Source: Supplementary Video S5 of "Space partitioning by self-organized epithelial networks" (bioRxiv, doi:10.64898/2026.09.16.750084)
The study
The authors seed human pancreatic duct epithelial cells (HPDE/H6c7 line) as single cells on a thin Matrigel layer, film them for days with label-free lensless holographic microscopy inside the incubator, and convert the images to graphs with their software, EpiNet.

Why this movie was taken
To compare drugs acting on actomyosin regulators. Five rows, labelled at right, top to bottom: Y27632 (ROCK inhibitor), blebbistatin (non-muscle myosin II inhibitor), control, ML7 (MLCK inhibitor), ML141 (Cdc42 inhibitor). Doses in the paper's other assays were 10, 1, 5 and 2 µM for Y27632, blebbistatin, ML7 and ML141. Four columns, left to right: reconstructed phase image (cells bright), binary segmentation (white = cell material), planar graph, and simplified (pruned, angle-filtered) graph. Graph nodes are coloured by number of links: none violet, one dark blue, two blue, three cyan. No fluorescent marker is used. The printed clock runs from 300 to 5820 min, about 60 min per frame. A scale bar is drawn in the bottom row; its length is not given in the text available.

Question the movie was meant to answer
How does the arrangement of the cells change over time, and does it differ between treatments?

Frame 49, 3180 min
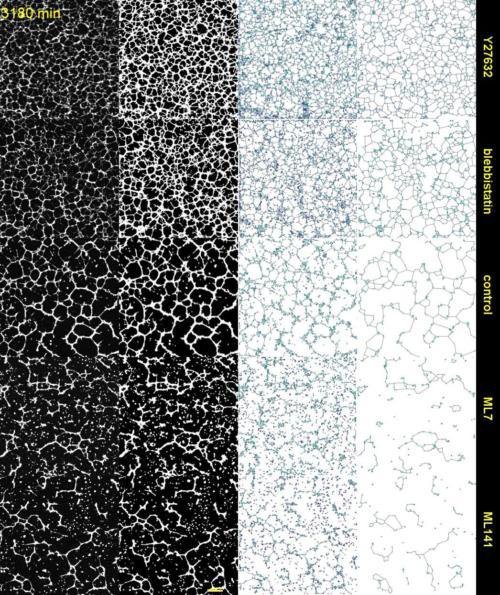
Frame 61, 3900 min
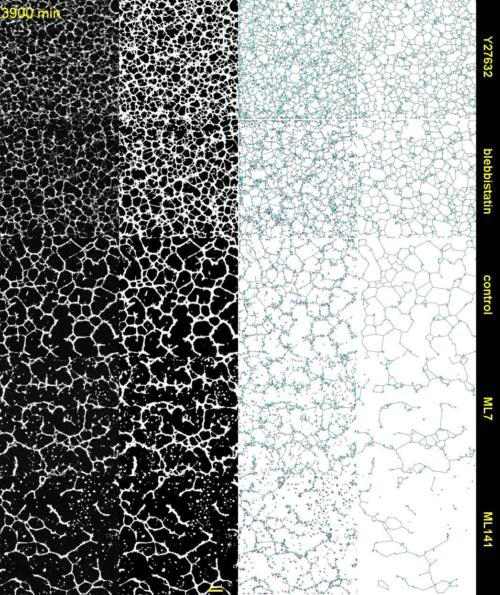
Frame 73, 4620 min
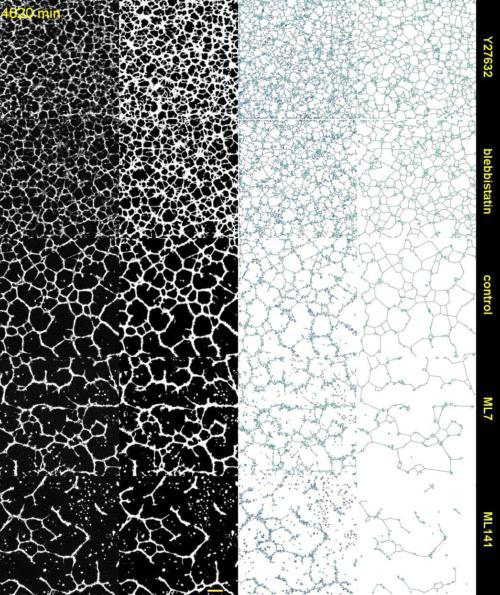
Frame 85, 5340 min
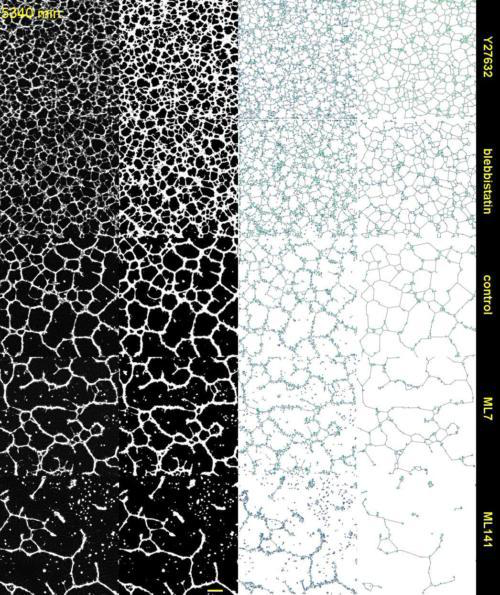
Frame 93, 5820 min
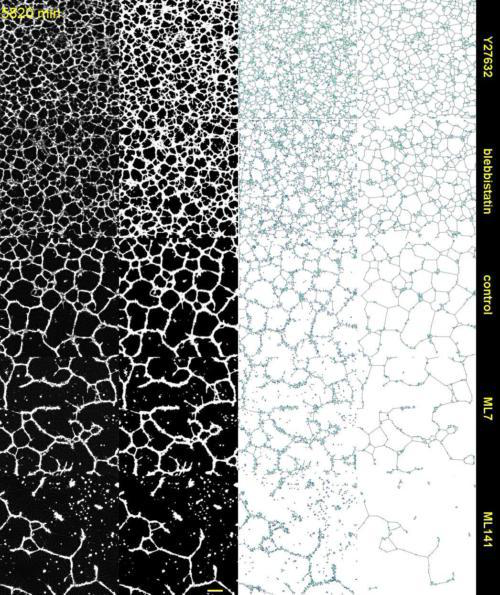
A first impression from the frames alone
Large gaps are divided by spurs while small meshes close: a possible two-way control of mesh size. Seen: small control meshes narrow or fill in, while free spurs grow into large gaps and some reach the opposite wall, near 4800 and 5520 min. Established: simple foam-like coarsening removes small cells and has no step that divides large ones. Inference: tension-driven loss plus spur-driven division could hold mesh size in a preferred range, with cell crowding or matrix guidance starting spurs. The events are clear, but too few here to prove size dependence.

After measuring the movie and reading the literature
Cell networks close small gaps, split big ones
In nets of pancreatic duct cells, small holes close while new side branches cross and divide some large holes; the authors already report this as what slows growth of the holes, and whether branching is really tuned to hole size could not be established here.

The test that a size set-point needs did not hold firmly, so the claim kept is narrow: in untreated duct-cell networks small meshes close while side branches cross and divide some larger gaps.

Both parts are in the pixels. In the control row a right-wall spur lengthens after 5400 min, meets the opposite stump at 5520-5580 min, and the new wall lasts to the end. Around 4800 min a hanging spur divides an upper-field gap of 376 px2. These are 2 divisions checked by eye; opposed spurs elsewhere shortened without bridging. Thirty meshes vanish in this row and 103 in Video S2. There was no drift or frame repetition. All 3 other movies opened agree, though their independence is unverified.

The explanation is the authors' own. They state that edge nucleation splits domains and gives negative feedback to tension-driven coarsening, and show a tension-only model whose mesh area runs away while the real network's grows little. They also say nucleation should become more likely with domain size, and that this is inferred. An endothelial model from 2008 already has small lacunae disappearing and large ones subdividing by sprouting.

Mesh size is not held constant by my measure. In 2 of 2 control movies mean closed-mesh area still rises, for example 364 to 524 px2 in S2. The authors' pruned-graph averages look flatter; the measures differ.

Is branch start tuned to gap size, beyond large gaps having more wall? Standing spurs cannot tell, because ruptured walls leave stubs in enlarged gaps. I counted only tips that entered empty space, per length of wall with room for a spur. In S2, 49 births gave an exponent of 0.41+/-0.18 if independent. Resampling spatial blocks widened this to -0.09 to 0.85. Adjusting for gap shape removed it (-0.06); adjusting for local wall density raised it (0.87); all adjustments together left 0.46. The small S5 and S6 samples are not significant, and S6 c1 had only 2 births. The answer depends on the adjustment, so size sensitivity is open, at about 40%, or 35% for the per-wall reading in S2.

Tension was not measured, and crowding and matrix guidance are untested because no nuclei or fibres are imaged. No figure viewed, including Supplementary S3 to S6, plots spur or division rate against mesh area.

Verdict: a real pair of events, already reported and explained in the source. What remains is a size-resolved birth rate, which the original 20-min full-resolution recordings of several wells could settle.

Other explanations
1. Spurs start equally along all wall and large gaps just have more wall: about 35%, not excluded. Split tracking also failed to reject it (p 0.11 to 0.27).
2. Gap shape, not size: irregular gaps bear more births and are larger. Solidity takes over the area term in S2. About 25%, overlapping rival 3.
3. Broken walls join two meshes and leave stubs in one large gap. Tips classed as breakage or other outnumber clean births, 111 to 49 in S2 and 41 to 10 in S5. Inflates standing spur density (0.03 to 0.70 per 100 px wall), so that is not used as proof; imperfect exclusion could also explain the solidity effect.
4. Cramped small gaps hide spurs: partly true, correction lowers the S2 exponent from 0.52 to 0.41.
5. Segmentation flicker: explains many automatic splits, not the events followed for hours by eye.
6. Foam coarsening alone: explains closures and rising area, makes no new walls; rejected as complete account.
7. Crowding or matrix guidance starts spurs: untested, no nuclei or fibres imaged.

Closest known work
Source preprint (opened): same observation and explanation; size dependence proposed, not measured.
PMC2528254, Merks 2008 (opened, passages): in an endothelial cell model smaller lacunae shrink and disappear while larger lacunae subdivide by sprouting, as in the quail yolk sac; in-vitro endothelial lacunae slowly grow. Differs: simulation and endothelium; no size-resolved rate in the passages read.
PMC11767722 (opened, passages): endothelial networks sprout then prune under flow; no gap-size-dependent division seen.
PMC6080801 (opened, passages): embryonic pancreatic ducts go from mesh to tree by pruning; loops are lost, not renewed.
Left as new: only an inconclusive size-resolved spur birth count.

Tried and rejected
Mesh-split tracking as a rate: contaminated by flickering walls; wall-length and area nulls both fit. Standing spur density: strong trend, rejected because broken walls leave stubs. Births restricted to gaps over 300 px2 in S5: 0.69+/-0.93, and 0.04+/-1.46 at longer minimum length, uninformative. Authors' asterisks in S6: too few, marker tracks unreliable. S8 line tracking: leaky, only broad counts used. Size effect as firm: withdrawn after block resampling and shape adjustment. Drug rows: not tested for spur births; meshes too small in pixels, or too few closed meshes in ML7 and ML141.

